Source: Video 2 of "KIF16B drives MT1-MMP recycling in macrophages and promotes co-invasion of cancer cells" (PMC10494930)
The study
The authors work with primary human macrophages and ask whether the kinesin motor KIF16B has a part in the intracellular traffic of MT1-MMP, a membrane-anchored protease that cuts extracellular matrix. They use tagged proteins, siRNA knockdown, surface-level measurements and invasion assays.

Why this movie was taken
It belongs to the part on the KIF16B C-terminus. The construct filmed, KIF16B-Cterm-YFP, holds only the C-terminal PX domain (a PI(3)P-binding lipid domain) and the short C-terminal extension; it lacks the motor and stalk domains. One living macrophage expresses KIF16B-Cterm-YFP (green) together with MT1-MMP-mCherry (red); overlap of the two would look yellow to orange. No drug treatment is mentioned. Single panel, merged confocal time lapse of part of the cell, 300 ms exposure per channel, 1 image per second, played at 10 frames per second. The printed clock (min:s) runs from 00:00 to 07:37. Scale bar 5 µm.

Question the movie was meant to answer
How are the KIF16B C-terminal fragment and MT1-MMP distributed relative to each other in a living macrophage, and how does this behave over time?

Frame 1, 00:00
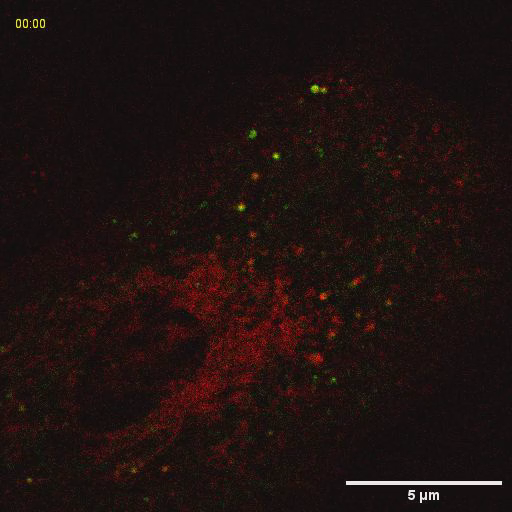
A human macrophage uses MT1-MMP to cut matrix at its surface, and it sets the amount there by making the protease in the ER and Golgi, delivering it to the plasma membrane, internalising it into endosomes and then recycling or degrading it. Full-length KIF16B is known from other work to walk toward microtubule plus ends and to hold early endosomes through its PX domain, which binds PI(3)P. The fragment here keeps that lipid-binding end but has no motor, so it can mark membranes but cannot pull them itself; the movie asks whether those membranes carry MT1-MMP.

At the start, most MT1-MMP-mCherry sits in a broad, reticular mass around a dark oval that is probably the nucleus, most likely newly made protein in ER and Golgi. The C-terminal fragment is nearly absent from this mass and instead gathers on small puncta in the outer cytoplasm, as expected for PI(3)P-bearing endosomes. Several of these also contain MT1-MMP, with the fragment dominating in some toward the cell margin and the protease in others beside the perinuclear mass. Other puncta carry mainly one protein, so the overlap is partial. A single frame cannot show whether doubly labelled spots are moving carriers or chance neighbours; shared movement would argue for the former.

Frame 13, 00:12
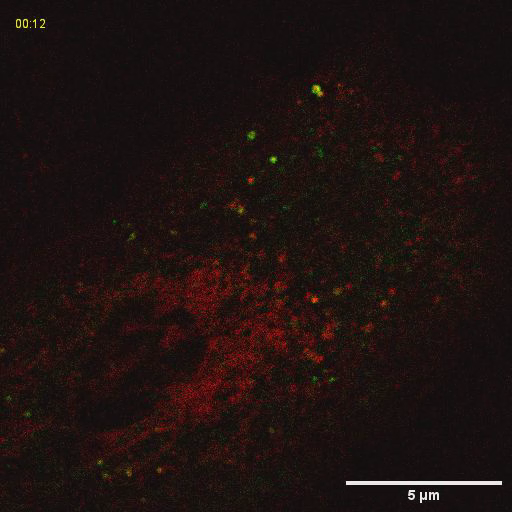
The macrophage's endosomes mostly jiggle or drift over these 12 s, while a few make short runs, as expected when carriers spend most of their time tethered or stalled and are only briefly pulled by motors. The clearest case is an elongated carrier bearing both the C-terminal fragment and MT1-MMP: its fragment-bearing body moves roughly half a micrometre toward the perinuclear mass by about 00:06, then nearly stops. From about 00:04 an MT1-MMP-bearing tail without fragment trails on its marginward side, and by 00:12 this is a separate small punctum. That could be a sorting tubule being pulled off, so that some MT1-MMP leaves the PI(3)P membrane, or a second carrier that had overlapped it. A brighter, MT1-MMP-rich carrier nearby creeps the same way, still doubly labelled. Such shared movement argues against chance neighbours. Because the fragment has no motor, something else must move them, perhaps dynein, given the inward direction.

Near the margin, the smaller member of the distal pair swings around its larger partner, suggesting tethered endosomes. Two fragment-rich puncta below the perinuclear mass stay put and gain no obvious MT1-MMP. The overlap therefore remains partial, and the perinuclear MT1-MMP pool remains nearly free of fragment.

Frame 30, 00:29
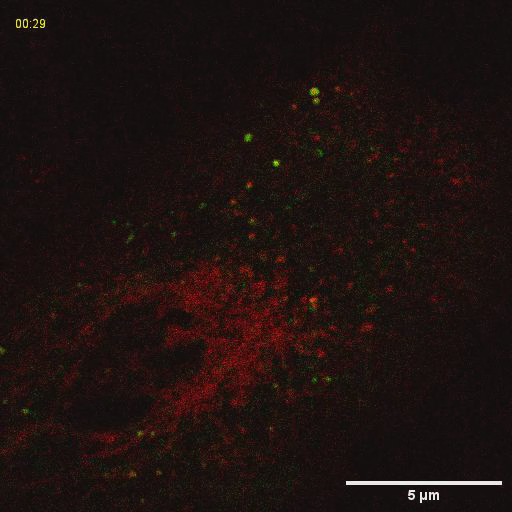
The macrophage keeps most of these endosomes parked, but several events stand out. The elongated carrier's doubly labelled body, stalled since the first seconds, starts inward again at about 18 s, leaving its small MT1-MMP-only punctum behind. By 23 s it lies against the brighter MT1-MMP-rich carrier, and it is still there at 29 s as a fragment-rich patch touching an MT1-MMP-rich one. This could be docking, early fusion or two domains of one endosome; the optics cannot separate these.

Outside the perinuclear mass, a bright doubly labelled endosome that had been parked since the start fades in place between 00:26 and 00:29. Fragment and MT1-MMP fall together, which fits the endosome leaving the focal plane better than loss of PI(3)P alone.

Along the nuclear edge, a fragment-positive punctum with some MT1-MMP moves steadily from the start of this interval at under 0.1 µm/s, roughly doubles its speed after about 00:24 and covers about 1.5 µm in all, reaching a nearly stationary punctum. That directed run suggests microtubule motors, although its path skirts the nucleus, so it does not reveal which motor.

Near the margin, the smaller endosome keeps swinging around its partner and now shows a slight gap from it, which fits tethering better than fusion. The perinuclear MT1-MMP pool still excludes the fragment.

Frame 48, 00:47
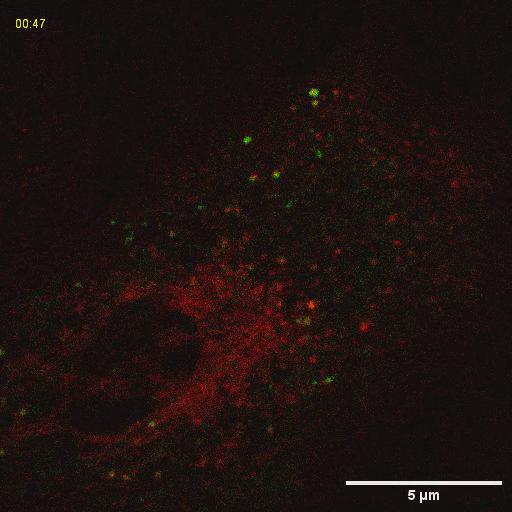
The macrophage's endosomes make and break contacts without visibly merging. The fragment-rich and MT1-MMP-rich partners that touched at 29 s are about half a micrometre apart within a few seconds, and by 47 s each is a distinct spot. That argues against completed fusion and favours brief docking or separating domains of one endosome. The fragment-rich partner now also shows MT1-MMP, but at this noise level that cannot be called transfer.

Toward the margin, a bright fragment-rich endosome, parked until about 32 s, moves roughly a third of a micrometre inward by 38 s, then stops. It carries MT1-MMP at about the same level before and after; its fragment signal dips by about a quarter meanwhile, so it only looks richer in the protease. A small height change could do this, so it is not evidence of cargo exchange.

Beside the nucleus, the running punctum passes the stationary one by about 32 s and parks some 0.6 µm beyond, while the other slips back about half a micrometre the opposite way. Their meeting was therefore only a crossing.

The distal pair stays together, and the two fragment-rich puncta below the perinuclear mass remain low in MT1-MMP, so the endosomes are still a mixed population.

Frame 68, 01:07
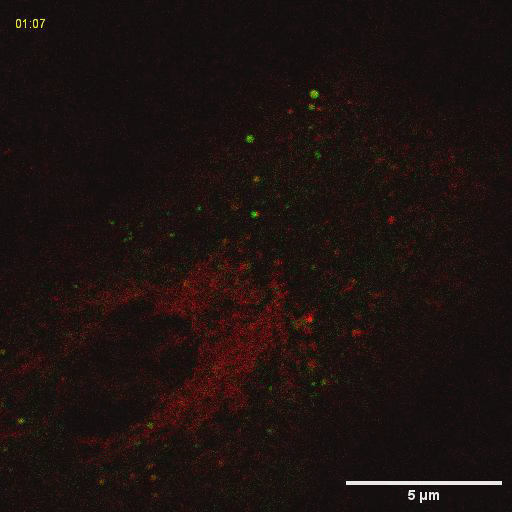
The macrophage moves one fragment-rich endosome inward in bursts, the stop-and-go pattern expected when motors intermittently engage a carrier. The bright endosome that had nudged inward by 38 s advances about half a micrometre by 51 s, almost stalls until 57 s, then runs again and slows by 01:07, covering about 1.5 µm in all. It passes close to a doubly labelled neighbour and leaves it behind, yet its own MT1-MMP signal falls only slightly, so that protease was not just the neighbour's. At times MT1-MMP appears along one flank; because the two channels may be imaged in turn, an offset during movement need not mean separate domains. The inward direction again makes dynein plausible.

Beside the perinuclear mass, the MT1-MMP-rich carrier returns to its fragment-rich partner by about 54 s and stays close, with both still distinguishable. Repeated contact now favours a persistent tether or linked domains over the single brief docking I suggested earlier. The distal pair stays together, and the perinuclear MT1-MMP pool still excludes the fragment.

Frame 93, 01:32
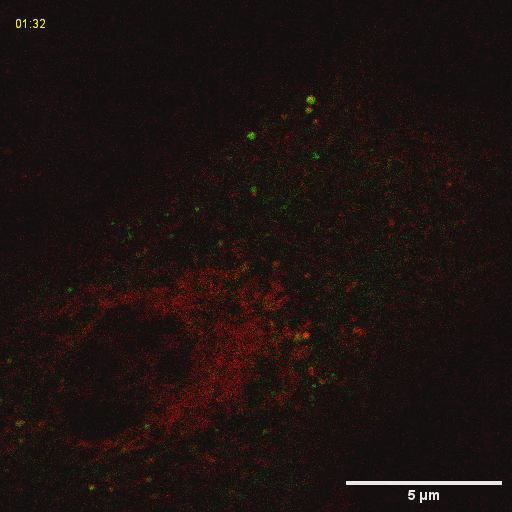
The macrophage now carries the bright fragment-rich endosome all the way to the perinuclear MT1-MMP region. It first runs obliquely, then turns and speeds up to about 0.2 µm/s, reaching a doubly labelled patch at the edge of that region by 01:20. At 01:24, what is probably the same endosome lies about 1 µm deeper while the patch remains, so passage or brief contact fits better than lasting fusion. It cannot be identified by 01:28; leaving the focal plane or losing fragment could each explain this. The sustained inward run strengthens the case for dynein.

The doubly labelled endosome it left behind stays parked until 01:30, then sets off inward, covering about 0.4 µm by 01:32 with MT1-MMP on its leading side. That offset fits sequential channel capture, so it need not reveal separate domains.

The pair beside the perinuclear mass shifts about half a micrometre together, supporting a physical link. The distal pair also remains together, its smaller member now showing clearer MT1-MMP. The perinuclear pool itself gains no lasting fragment signal.

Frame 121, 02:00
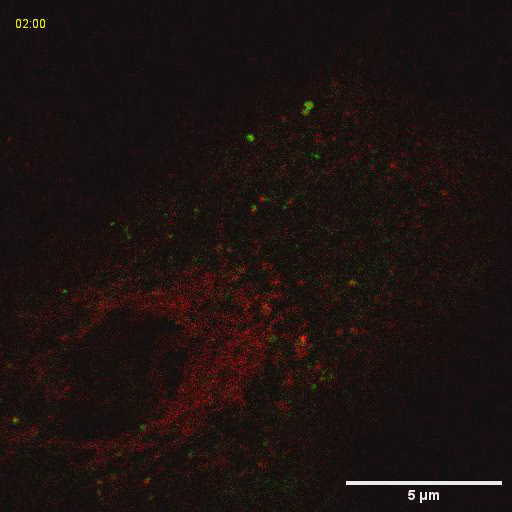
The macrophage pulls the doubly labelled endosome inward in one short run and then parks it, as when motors let go or a tether takes over. It covers about 0.75 µm by 01:37, then stays near that position, edging back only slightly by 02:00. Once stationary, fragment and MT1-MMP overlap more closely, supporting my reading that the earlier offset came from movement between exposures. The two proteins therefore probably share this carrier. By 02:00 another MT1-MMP-bearing punctum with adjacent fragment lies beside it, without evident fusion.

The pair beside the perinuclear mass becomes a compact, elongated doubly labelled structure from about 01:51. This could be tighter docking or fusion, but a fragment-positive punctum about 1 µm nuclear-ward by 01:55 might be the departed partner.

The distal pair drifts about 0.2 µm inward while its members draw together, still distinguishable. In the outer cytoplasm, a doubly labelled punctum stays put from about 01:41, so co-carriage does not require continuous transport. The perinuclear MT1-MMP pool still excludes the fragment.

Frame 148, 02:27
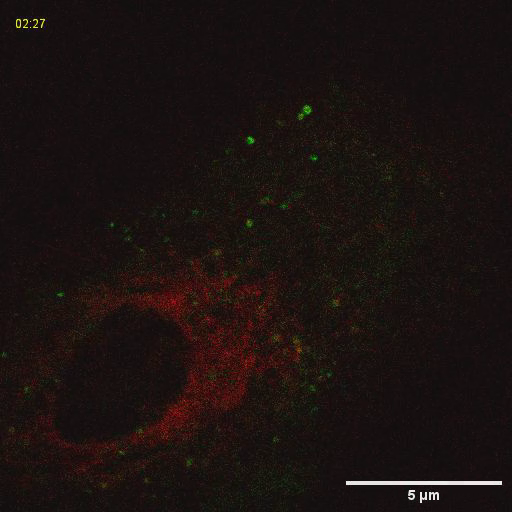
The macrophage transports two doubly labelled endosomes inward in separate short bursts. The punctum that had stayed parked in the outer cytoplasm runs about 0.75 µm toward the perinuclear mass by 02:04, then holds there, still carrying fragment and MT1-MMP. The endosome that had parked after its 01:30 run restarts at about 02:21 and covers about 0.6 µm by 02:24, then stops again with both labels. Runs of a few seconds between long halts fit brief motor engagement. At the perinuclear mass, fragment-rich and MT1-MMP-rich parts of the elongated carrier can again be told apart at times, which weakens my suggestion that they had fused.

At 02:27 alone, the MT1-MMP puncta of the outer cytoplasm vanish together, while the dark oval gains a clean outline within the reticular pool; one second earlier both looked as before. The fragment image of the same time point has not changed. Only the MT1-MMP exposure was therefore taken at another height, probably mid-nucleus, which strengthens the oval's identity as the nucleus. MT1-MMP was not degraded, and its absence from fragment-bearing endosomes here cannot be read as cargo loss.

The distal pair remains joined, and the perinuclear pool still largely excludes the fragment.

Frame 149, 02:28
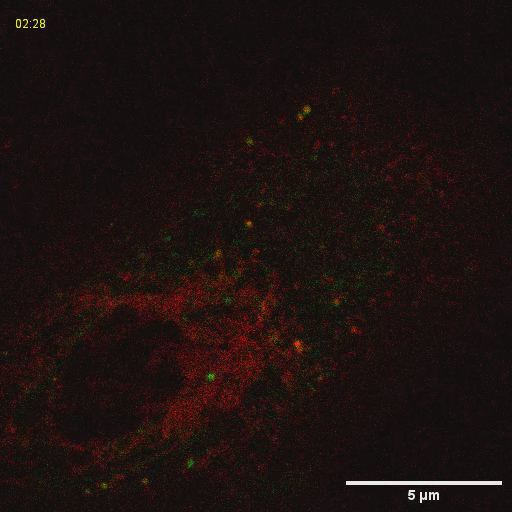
The macrophage has not remodelled its traffic in this second; the MT1-MMP exposure is back at its former height, while the fragment exposure is now the displaced one. MT1-MMP therefore returns on the distal pair, their isolated neighbour and the parked punctum nearer the nucleus at almost unchanged positions, and on many puncta across the outer cytoplasm, while the fragment dims on these same endosomes. A displacement that catches MT1-MMP at 02:27 and the fragment at 02:28 means the fragment is recorded first and MT1-MMP second at each time point, so MT1-MMP should seem to lead on any moving carrier, as it did at 01:32. The ratio of the two labels means nothing at these two time points.

MT1-MMP signal lies across the nuclear oval again, as it did before 02:27, probably from ER above or below the nucleus. A bright fragment-rich punctum now stands out within the perinuclear pool, where only a faint spot lay before. It was brought into focus rather than newly transported, and shows that individual PI(3)P-bearing endosomes can lie among these membranes at another height, while the pool itself still excludes the fragment.

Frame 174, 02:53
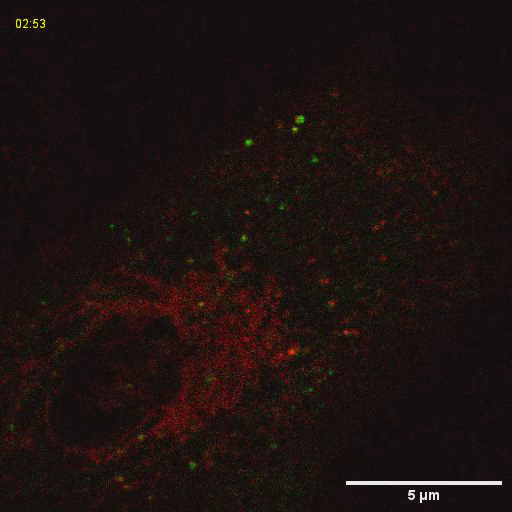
The macrophage moves a few endosomes inward while most stay parked. In the distal pair the smaller member goes first: from about 02:40 it moves some 0.3 µm inward, opening a gap, so that by 02:49 their centres lie about 0.6 µm apart. The larger one then follows by about 0.2 µm, closing to roughly 0.4 µm by 02:53, while their isolated neighbour stays put. One leading and the other catching up suggests an elastic tether or a shared track rather than a rigid link, and excludes whole-cell drift for this step.

The doubly labelled endosome nearer the perinuclear mass restarts at about 02:44, moves about half a micrometre inward by 02:47 and stops. An MT1-MMP punctum comes in from the marginward side at about 0.2 µm/s, covers more than 1 µm from 02:42 and halts close to where the endosome had just been. The two were clearly separate beforehand, so this is not cargo splitting off; a second carrier probably uses the same microtubule. The endosome keeps some MT1-MMP.

By 02:29 fragment is bright again on the distal endosomes and the punctum inside the perinuclear pool has faded without moving, confirming the focal explanation. The pool still largely excludes the fragment.

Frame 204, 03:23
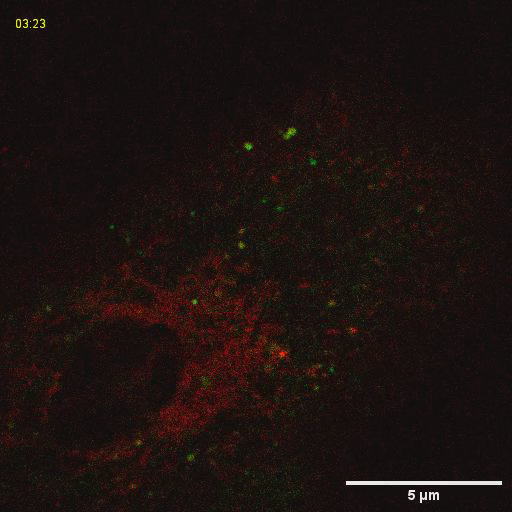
The macrophage draws its linked endosomes into closer contact without visibly fusing them. The larger member of the distal pair keeps closing on the smaller one, by about a quarter of a micrometre up to 03:03, and the two become one compact shape by 03:06. They creep on together, and by 03:23 a smaller lobe is again distinguishable, with both lobes doubly labelled. Tight docking fits better than completed fusion, although mixing below the resolution cannot be excluded.

The fragment-rich endosome near the perinuclear mass and the MT1-MMP punctum that followed it hold a spacing of about 0.8 µm for some 20 s. From about 03:14 the punctum moves in again, and by 03:23 they are about 0.45 µm apart, the endosome itself having advanced about 0.25 µm, with each now showing both labels. This again looks like one carrier trailing another along one track.

Beside the MT1-MMP-rich carrier, the fragment-bearing patch goes from its outer to its inner side by about 03:18, suggesting a tethered partner swinging round, or a different neighbour. A fragment punctum within the perinuclear pool brightens almost in place, from refocusing or recruitment; the pool still largely excludes fragment.

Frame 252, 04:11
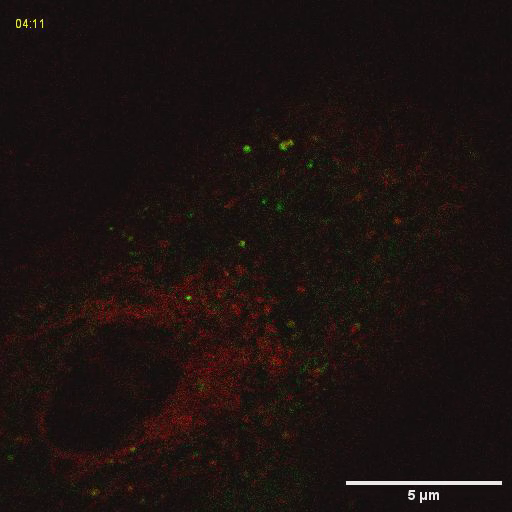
The macrophage keeps its distal endosomes linked while drawing them slowly inward. The pair creeps about 0.4 µm inward and rotates, while its isolated neighbour hardly moves. By 04:03 a small gap opens, and by 04:11 the members touch again, with the marginward one showing more MT1-MMP relative to fragment. Separating after such tight contact again favours tethering over fusion.

The MT1-MMP punctum trailing the fragment-rich endosome near the perinuclear mass reaches it at 03:27 and is no longer separate by 03:29. No departing punctum is seen. The endosome's MT1-MMP signal rises only briefly and is near its earlier level by about 03:40, so docking followed by exit from the focal plane fits at least as well as fusion; the movie does not decide.

A doubly labelled punctum nearer the perinuclear mass travels inward in two bursts, about 0.8 µm by 03:37 and another 0.6 µm by 03:58, with a halt of about 10 s between, then stalls. The fragment punctum in the perinuclear pool only jitters by about 0.25 µm, as if tethered. The MT1-MMP-rich carrier is no longer distinct after 03:47; the nuclear outline also sharpens, so focal drift may explain its loss. The pool still largely excludes fragment.

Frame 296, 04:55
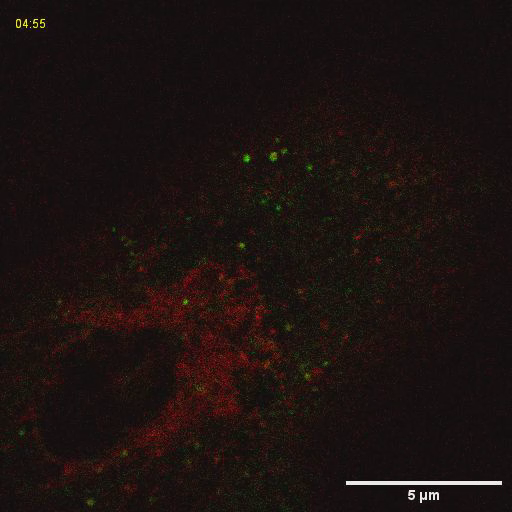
The macrophage now shifts its most distal endosomes inward almost as a group. The linked pair and its once-stationary isolated neighbour creep little until about 04:33, then advance together, mostly by 04:44, covering about 0.3 to 0.45 µm in all. The cell's faint outer margin beside them also draws back by about a quarter of a micrometre over this interval, while fragment-bearing endosomes just deeper move 0.1 µm or less. Retraction of the peripheral cytoplasm therefore probably carries much of this shift, and dynein hauling the pair explains less of it.

During that step the pair's members part, and by 04:55 a clear gap of about a third of a micrometre separates them, with both still doubly labelled. This again argues against completed fusion, and their tether is looser or lost.

On the far side of the nucleus, a fragment-rich punctum runs about 0.8 µm toward the nucleus from 04:33 to 04:48, then stalls. A bright MT1-MMP-rich punctum shows at the outer edge of the perinuclear mass from 04:18 to 04:33; it may be the lost carrier back in focus. The fragment punctum within the pool stays almost in place, and the pool still largely excludes fragment.

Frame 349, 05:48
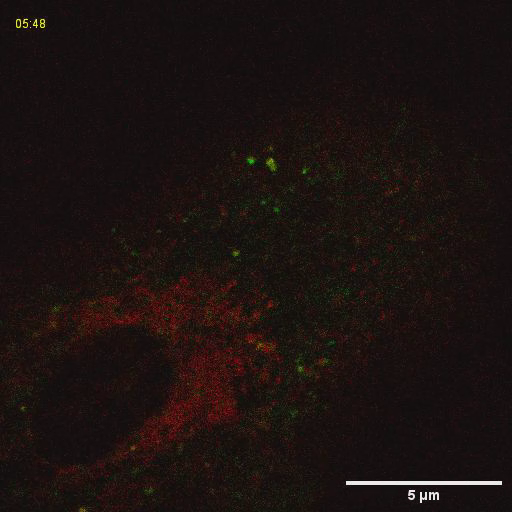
The macrophage's distal endosomes meet again, so their link was loosened rather than lost at 04:55, as I had allowed. The smaller member stays on the marginward side until about 05:22, touches its partner at 05:28 to 05:30, stands clear on the marginward side once more at 05:34, and by 05:39 sits on the inward side. At 05:48 the two form one elongated, doubly labelled structure. Given these partings, swinging on a tether is likelier than fusion. Their isolated neighbour also comes about a quarter of a micrometre closer.

The doubly labelled endosome near the perinuclear mass creeps about 0.3 µm inward, mostly after 05:04. That is far slower than its neighbours' motor-like bursts, and the perinuclear mass and nucleus shift in a broadly similar direction, so cytoplasmic drift may contribute.

Within the pool, the fragment punctum wanders in short steps, brightens by 05:22 and is gone by 05:30. Leaving the focal plane is likelier than abrupt PI(3)P loss, though neither is shown. The remaining pool still largely excludes fragment, while doubly labelled puncta persist at its outer edge.

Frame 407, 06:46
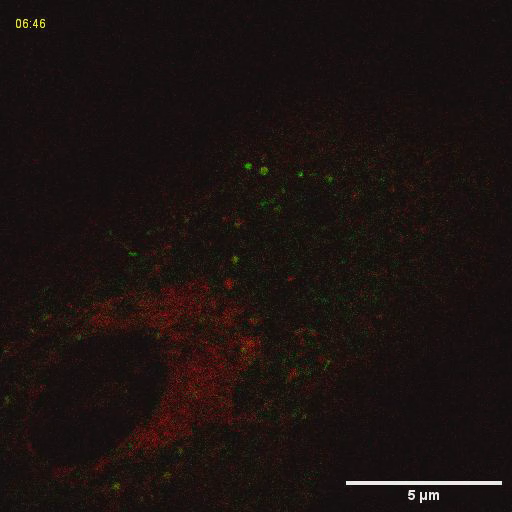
The macrophage sends one member of its distal pair inward alone, ending their long tether. The pair stays elongated until about 06:11; by 06:13 the smaller, doubly labelled member stands clear, and over the next few seconds it runs about 0.8 µm inward, with MT1-MMP leading as expected from the order of the exposures. Two partners that had touched and parted since the start were therefore never fused. The departed endosome halts at 06:17, slips back about a quarter of a micrometre marginward, then from about 06:30 runs another 1.1 µm toward the perinuclear mass by 06:36, still carrying both labels, and slows and dims by 06:46. The fast inward runs fit dynein; the slip back could be a weak opposing pull or simple recoil.

The remaining distal endosome and its isolated neighbour creep only about 0.2 to 0.35 µm inward. The parked doubly labelled endosome and nucleus also shift about 0.2 µm, so cytoplasmic drift could explain much of this.

At the edge of the perinuclear pool, an MT1-MMP-rich punctum stays in place with little fragment, showing that PI(3)P-binding fragment is not on every MT1-MMP carrier. The pool still largely excludes it.

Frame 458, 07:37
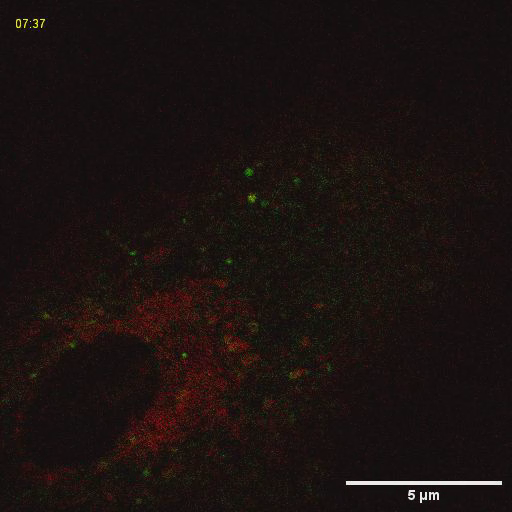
The macrophage finally pulls one distal endosome away from its neighbour, again in an uneven inward run. The carrier with more MT1-MMP hardly moves until 07:03, shifts about 0.45 µm past its neighbour by 07:12, then creeps on, covering nearly 1 µm while keeping both labels. The neighbour moves only about 0.2 µm, so general drift cannot explain the run; dynein remains plausible but untested.

A fragment-rich punctum appears within the perinuclear pool by 06:54 and then only jitters, without obvious MT1-MMP enrichment. It may be the punctum lost at 05:30 back in focus. The parked endosome near the pool looks more fragment-dominated by 07:37, but MT1-MMP signal is weaker across much of the cell, so bleaching or focus could explain this.

Over the whole movie, the fragment shares some mobile endosomes with MT1-MMP but largely avoids its perinuclear pool. This fits PX-domain targeting to endosomes, without showing that full-length KIF16B moves them.

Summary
A macrophage controls surface MT1-MMP through synthesis, delivery, endocytosis and recycling. The motorless KIF16B fragment can bind PI(3)P membranes but cannot pull them. Throughout, most MT1-MMP stayed in a perinuclear reticular pool, probably ER and Golgi, while the fragment gathered mainly on outer endosomes, some carrying MT1-MMP. Most endosomes jiggled or parked, with bursts of a few seconds. One fragment-rich endosome with MT1-MMP ran inward from about 00:47 and reached the perinuclear region by 01:20; doubly labelled ones made short inward runs around 01:30, 02:01, 02:21 and 02:44. Dynein is plausible but was not tested. A distal pair met, swung and parted repeatedly, with a clear gap at 04:55 and renewed contact by 05:30; at 06:13 its smaller member left and ran inward alone. The remaining one moved past its neighbour by 07:12. The cell margin beside them withdrew by more than 1 µm and the nucleus shifted about 1 µm along the same axis, so retraction and drift explain part of the slow inward creep. A single brief focal jump displaced the MT1-MMP image at 02:27 and the fragment image at 02:28.

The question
The movie answers partly. The fragment and MT1-MMP overlap on a subset of endosomes, and some stay doubly labelled while moving, which argues against chance overlap. The inward runs at 01:30 to 01:35 and 06:12 to 06:36, and the distal carrier at 07:03 to 07:37, show this best. During fast runs MT1-MMP leads slightly, because the fragment was recorded first. Other puncta carry mainly one protein, and the perinuclear pool largely excludes the fragment in the frames at 00:00, 02:28, 04:11 and 07:37. This mixed pattern persists to the end. Height changes, fading MT1-MMP signal and the delay between channels prevent reliable measurement of cargo gain or loss. One cell without a control cannot show how the fragment, or full-length KIF16B, affects MT1-MMP transport.

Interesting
1. Paired endosomes repeatedly touch and separate without resolved fusion, and one finally departs intact. They may share a tether, microtubule or ER contact. I am fairly confident of the association but unsure of its cause. Fast three-dimensional imaging with EEA1, tubulin and ER markers, and nocodazole, would help.

2. Of 23 straight stretches longer than 0.5 µm among the brighter fragment-bearing puncta, 17 pointed toward the nucleus, 6 skirted it and none pointed outward. The fragment might compete with endogenous KIF16B for PI(3)P membranes, shifting the balance toward dynein; full-length KIF16B carries early endosomes outward and binds PI(3)P through its PX domain [PMC10662051]. I am confident of the bias in this cell, much less of its cause, because there is no control and this end of the cell was retracting. Compare drift-corrected tracks with a lipid-binding PX mutant, full-length KIF16B and dynein inhibition.

3. At 00:04 to 00:12 an MT1-MMP tail without fragment separated from a doubly labelled carrier; other MT1-MMP puncta carry little fragment throughout. Some MT1-MMP may be sorted out of PI(3)P endosomes in tubules: in cancer cells, internalised MT1-MMP recycles under control of WDFY2, a protein on PI(3)P-rich endosomal tubules [PMC6599030]. Late endosomes or secretory carriers are alternatives. A few fragment-rich puncta lie within the perinuclear pool, perhaps PI(3)P endosomes among ER and Golgi. I am moderately sure of the mixture, less of the identities. Rab5, Rab7, Golgi and PI(3)P markers, with VPS34 inhibition, would test this.

